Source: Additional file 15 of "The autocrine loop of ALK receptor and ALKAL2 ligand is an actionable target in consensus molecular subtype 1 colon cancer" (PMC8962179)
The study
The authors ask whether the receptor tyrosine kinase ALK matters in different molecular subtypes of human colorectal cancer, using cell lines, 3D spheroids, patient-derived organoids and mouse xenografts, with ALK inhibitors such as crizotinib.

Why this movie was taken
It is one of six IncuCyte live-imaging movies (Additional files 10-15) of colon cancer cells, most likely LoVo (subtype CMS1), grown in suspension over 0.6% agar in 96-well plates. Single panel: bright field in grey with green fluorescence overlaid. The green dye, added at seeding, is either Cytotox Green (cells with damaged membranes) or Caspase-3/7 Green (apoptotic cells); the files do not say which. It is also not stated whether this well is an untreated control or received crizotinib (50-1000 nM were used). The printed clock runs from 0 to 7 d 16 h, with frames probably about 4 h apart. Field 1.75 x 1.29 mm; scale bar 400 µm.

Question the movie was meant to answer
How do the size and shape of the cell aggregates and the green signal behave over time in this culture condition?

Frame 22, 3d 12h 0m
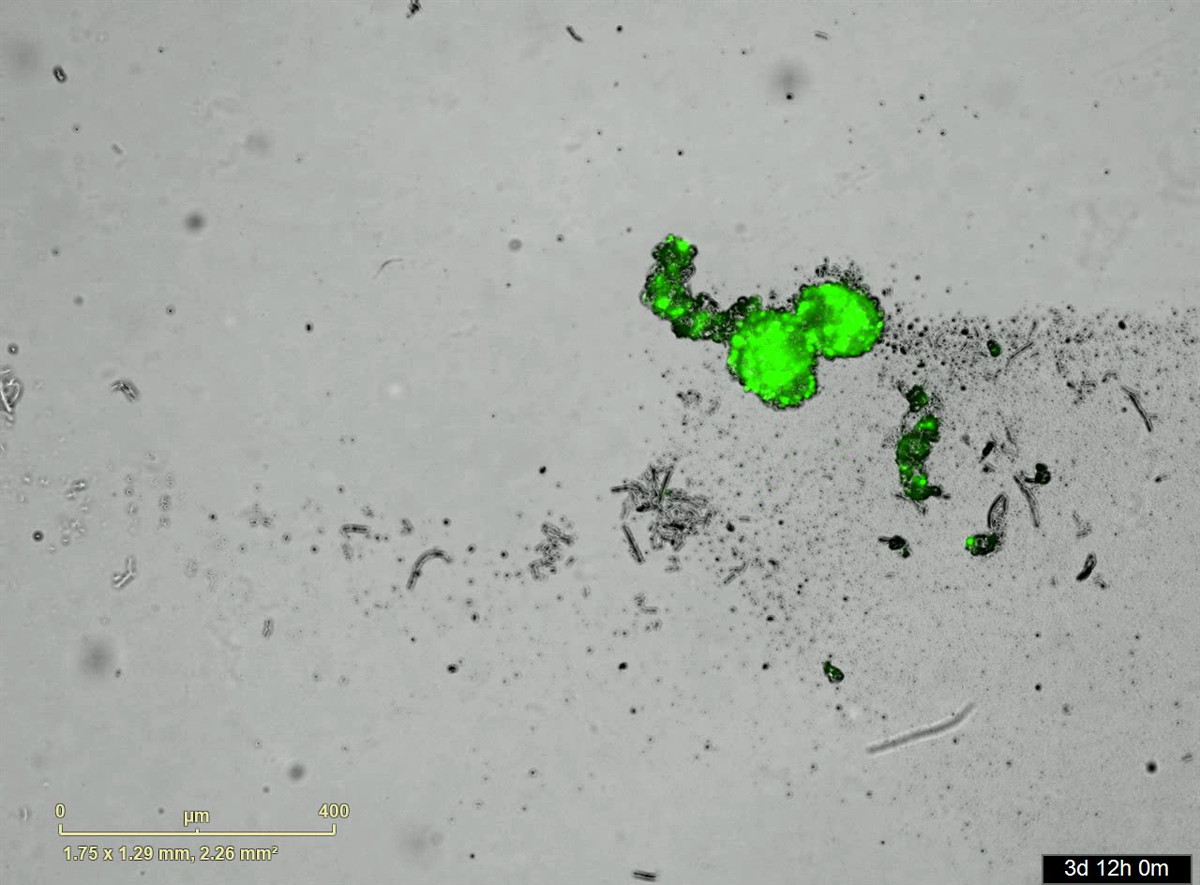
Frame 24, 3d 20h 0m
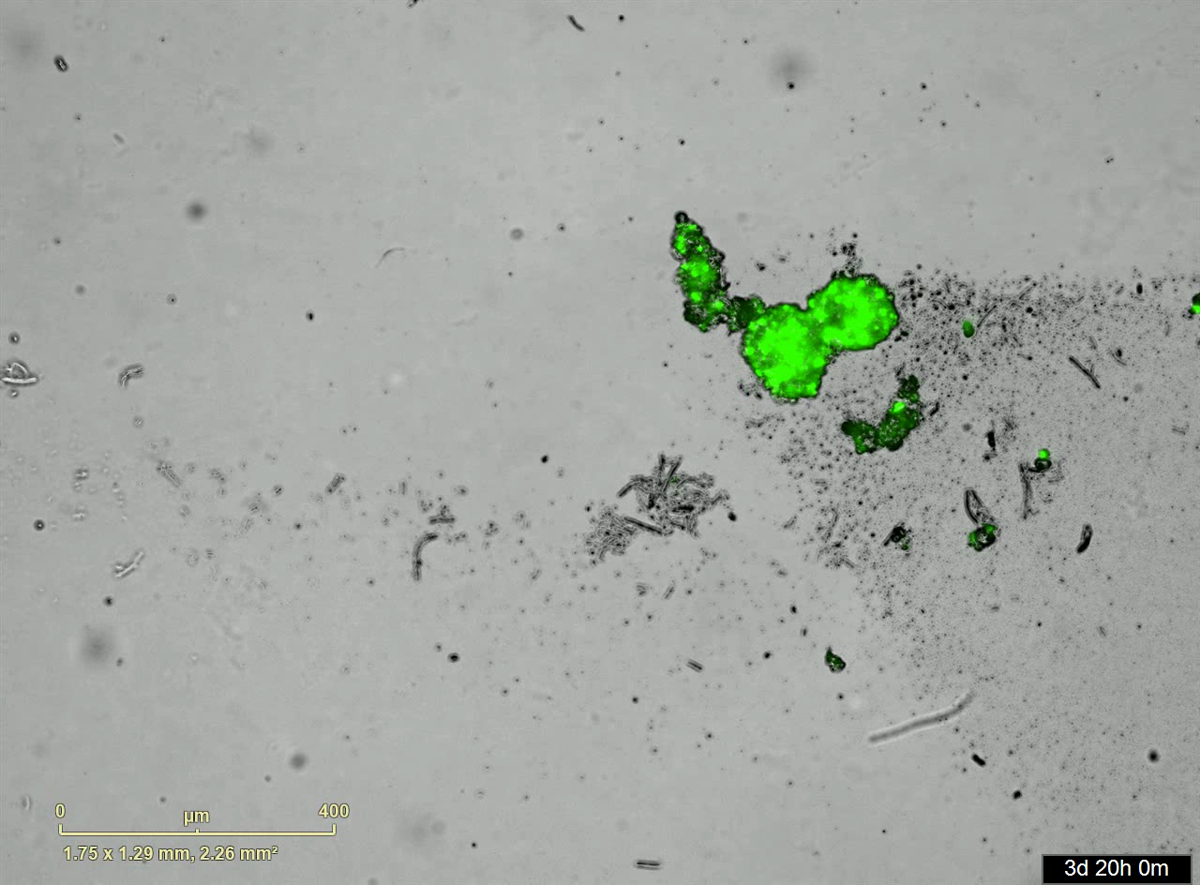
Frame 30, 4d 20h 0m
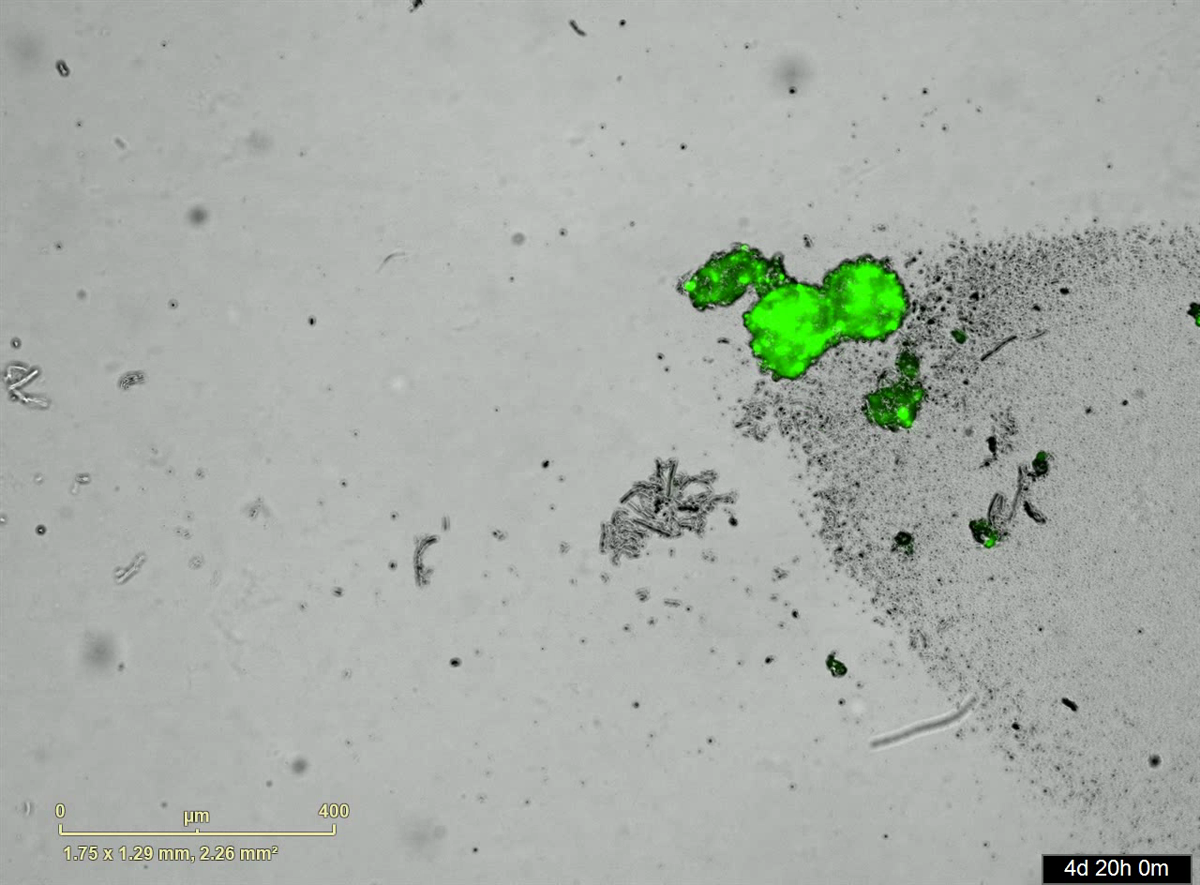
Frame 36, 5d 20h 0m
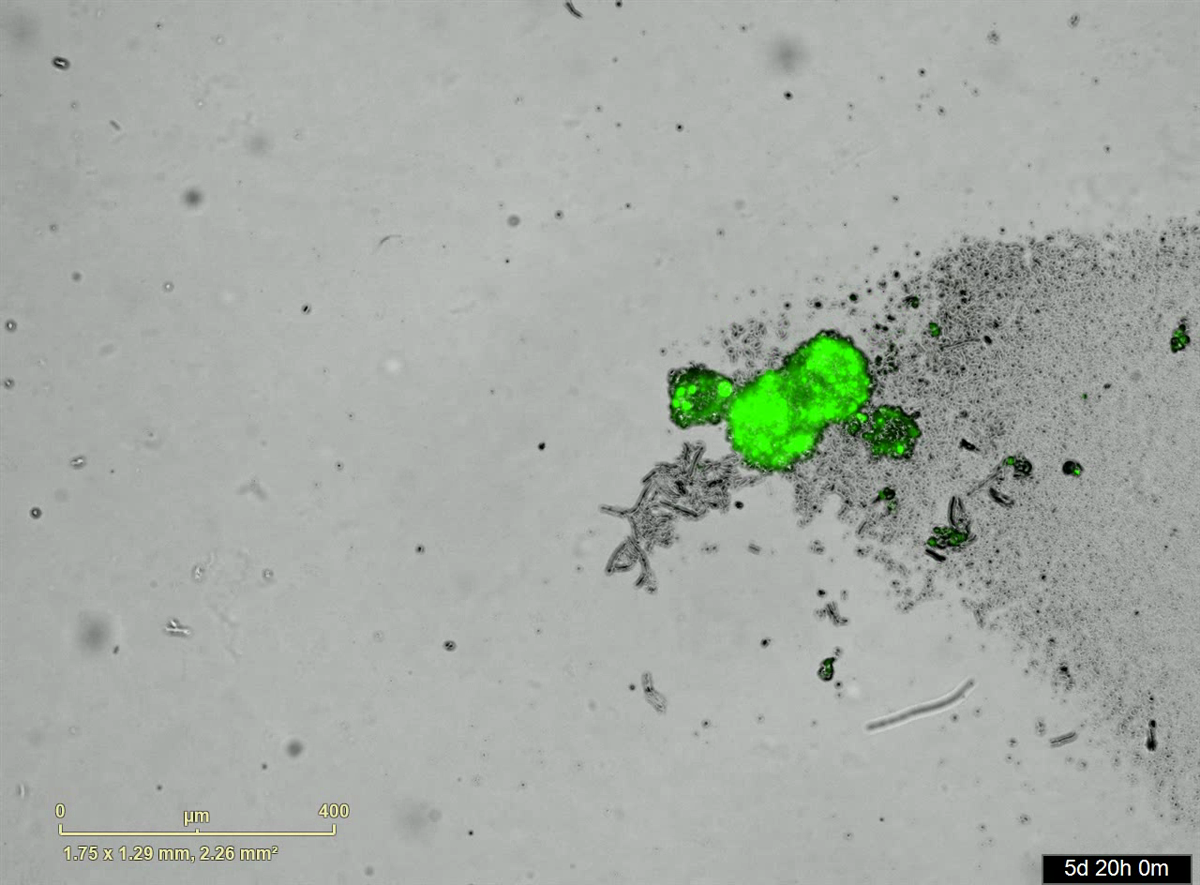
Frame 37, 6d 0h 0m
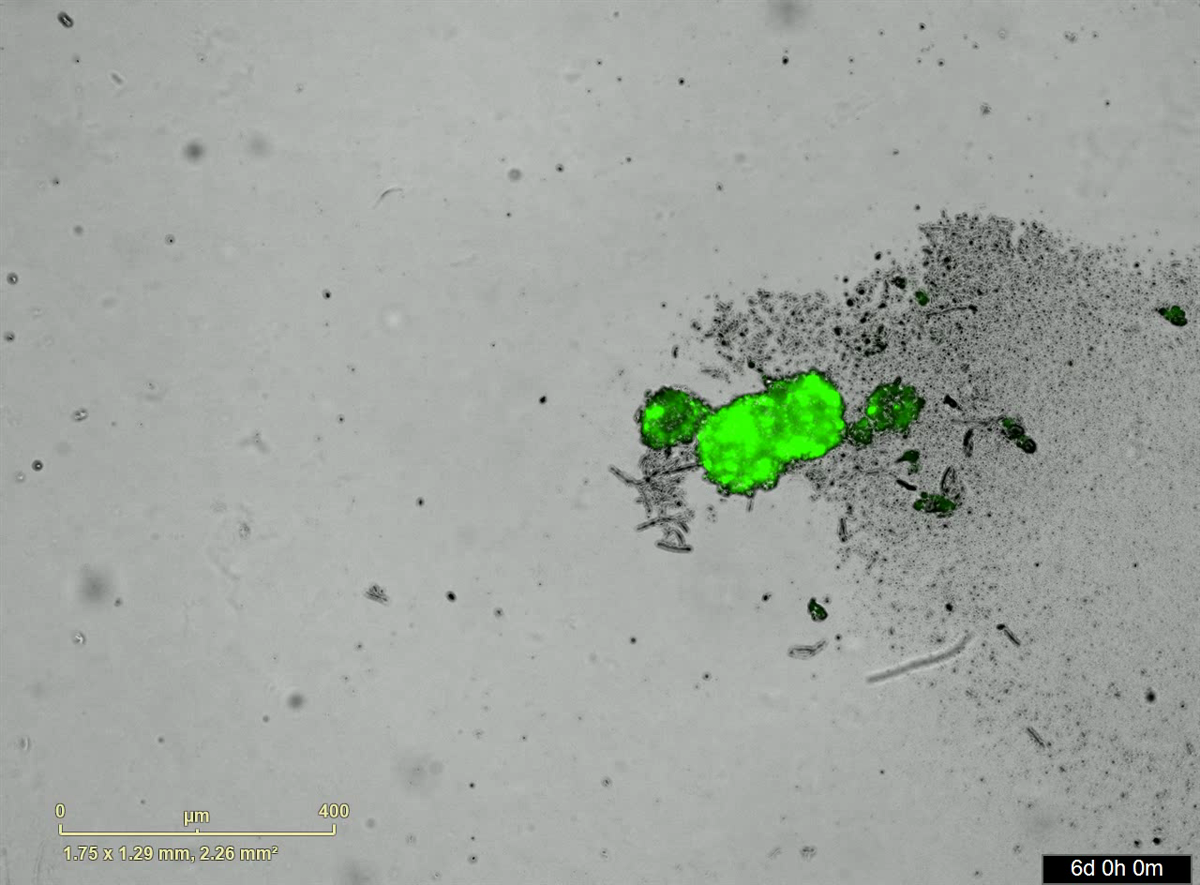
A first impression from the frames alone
Fusion stalls for more than a day, then completes late: a waist that appears arrested closes in about two days. Seen: the two lobes already share a contact by 2d 12h, and the waist stays near 70 µm through 4d 20h (frame 30). It then widens to about 95 µm (frame 36), 105 µm (37) and 125 µm (39), and the body is almost round by frames 43-45. Established: simple liquid-like coalescence of aggregates widens the neck fastest at first and then slows. Here the late phase is the faster one. Inference: the lobes were jammed or solid-like and later softened or gained contractile cells. Possible routes are survivors spreading over the seam, loss of stiff dead material inside, or regrowth of a living rim. Tilt of the turning body could exaggerate single steps, but the trend survives several orientations.

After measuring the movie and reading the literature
Two joined tumour clumps pause, then merge late
In one well, two touching clumps of colon cancer cells kept a narrow waist of roughly 60-75 µm for about a day and a half, then became one nearly round body over the next two days; neither of two comparable wells showed so long a pause, and the restart came when the clump and the debris around it were disturbed, so its cause is open.

The cause of this event cannot be tested on these files: there is no depth view, live-cell label, force reporter or handling log. What can be said is what the outline did, in one doublet.

Two brightly dye-positive tumour-cell aggregates meet at about two days and form a dumbbell. From 84 to 116 h the waist stays near 60-75 µm with little slope at three intensity cut-offs. It then widens at about 0.9 µm/h on average, with a burst of 2-3 µm/h around 6 d, to about 135 µm. The body shortens and fattens together, and its aspect ratio falls from 2.1 to 1.2, so the rounding is true and not only tilt. An earlier joining phase was also present, but its rate is uncertain because a dim third lobe, the cut-off and a roll shift readings by about 20 µm.

Two explanations remain about equally likely. One is slow coalescence of partly dead tissue that completes as survivors grow and rearrange. Lobe size and a volume proxy do not rise in the pause and rise during closure, and thickening the plateau outline does not reproduce the closure, so the lobes truly merge. Bodies enlarge late in 4 of 4 slow-growing wells. But the other three also enlarged during the hours of this pause, which speaks against a shared restart at 5 d. The other explanation is mechanical. The pause is a period when debris lies still and the body keeps its pose; the waist widens at intervals when the body turns or crystals move, and is nearly flat over frames 33-35 when they again do not. Against a purely mechanical reading, the waist rises from 72 to 88 µm within one orientation.

Bulk jamming followed by softening, the first reader's idea, is not shown. One attached satellite loses area during the pause, but its aspect ratio hardly changes and the other satellite is stable, so this is weak evidence either way.

Late completion of fusion is seen in 2 of 2 comparable wells (files 12 and 14), the long pause in 0 of 2. File 10, identified as control from Fig. 3C, and file 13, by likeness, offer no comparable doublet.

Fig. 3 plots area and green intensity to about 104-108 h, and I found no fusion kinetics in the text. The nearest paper opened, PMC7387529, already shows spheroid fusion departing from liquid-drop behaviour with late rounding. I found no pause and restart in the passages read, but searches were limited. The observation is real, single and of modest interest.

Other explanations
1. Handling and rolling set the timing of the apparent restart, about 40%. For: in frames 23-31 crystals and stationary marks shift together and the body keeps nearly one pose until 30. The step at frame 31 comes with a turn. Between 31 and 32 the field jumps 23 px and the crystal cluster moves 26 px relative to fixed marks; crystals move again at 32-33 and 35-38, with a 46 px jump of one window at 36-37. The waist widens at 30-31, 32-33 and 35-38 and is nearly flat over 33-35, when crystals and marks again move together. A non-round seam may have looked narrow in the plateau pose. Against: orientation at frames 32-36 is 144-157 degrees, like the plateau, yet the waist rises 72 to 88 µm; final rounding cannot be a view effect.
2. Bulk jamming then softening or contractility (the first reader), about 15%. For: poor fit of a single-rate curve. Against: the attached left satellite loses segmented area in the plateau (about 12,500 to 8,900 µm², frames 24-30), so tissue was not frozen throughout. That evidence is limited: its aspect ratio barely changed (2.19 to 2.05), and the right satellite kept its area (about 7,900 to 8,100 µm²). The satellites are dimmer, so local jamming of the bright lobes stays possible.
3. Satellite or third-lobe cells filling the seam, about 3%. For: the right satellite passes close to the lower notch in frames 32-36. Against: both satellites remain after closure; inscribed-circle centres approach from 107 to 96 µm, frames 31-37.
4. Threshold or display artefact, or one lobe lying over the other, about 2%. Green is clipped and display-scaled, but three cut-offs and two methods agree on trend, and the outline becomes one smooth oval in several orientations.

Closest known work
Nearest opened: PMC7387529 (passages). Spheroid fusion departs from the liquid drop model; dense, matrix-rich spheroids fuse slowly and remodel late through elongated intermediates to regain a sphere. Same: slow fusion, late rounding. Different: healthy primary cells; no pause and restart in the passages read. What is left as new is only the pause and restart in one doublet.
PMC9461702 (passages): doublet roundness fitted by an exponential to a plateau; maturation slows fusion; growth raises doublet area. Same readouts; cartilage-forming spheroids; no late restart in the passages read. It cites Ongenae et al. 2021 on activity-induced fluidization and arrested coalescence, which was not opened and is only a lead.
PMC11820107 (passages): side-view imaging of tumour spheroid fusion; no drug-related pause in the passages read.
PMC8358442 and PMC11048098: abstract openings only; maturation state, or hyaluronic acid, governs coalescence of tumour spheroids.

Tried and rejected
- Bright-field mask for a dye-independent waist: failed.
- Cut-off 120: too noisy in the plateau.
- Distance-transform waist after frame 37: picks the satellite bridge, discarded.
- Profile waist before frame 17: only one lobe segmented, discarded.
- File 11 at frame 46: outline includes an attached piece (solidity 0.916), not used.
- Growth-only closure: rejected. Pure tilt: rejected.
- Seam filled by less dye-positive cells: seam usually dimmer than lobes, before and after closure, so undecided.
- A matching plateau: file 14 goes about 93 to 162 µm, frames 28-47, without one. File 12 has only short pauses (frames 27-30, 36-39), its lobes lie along a fibre, and its readings are threshold-sensitive.
- Handling shifts were not measured in files 12 and 14.

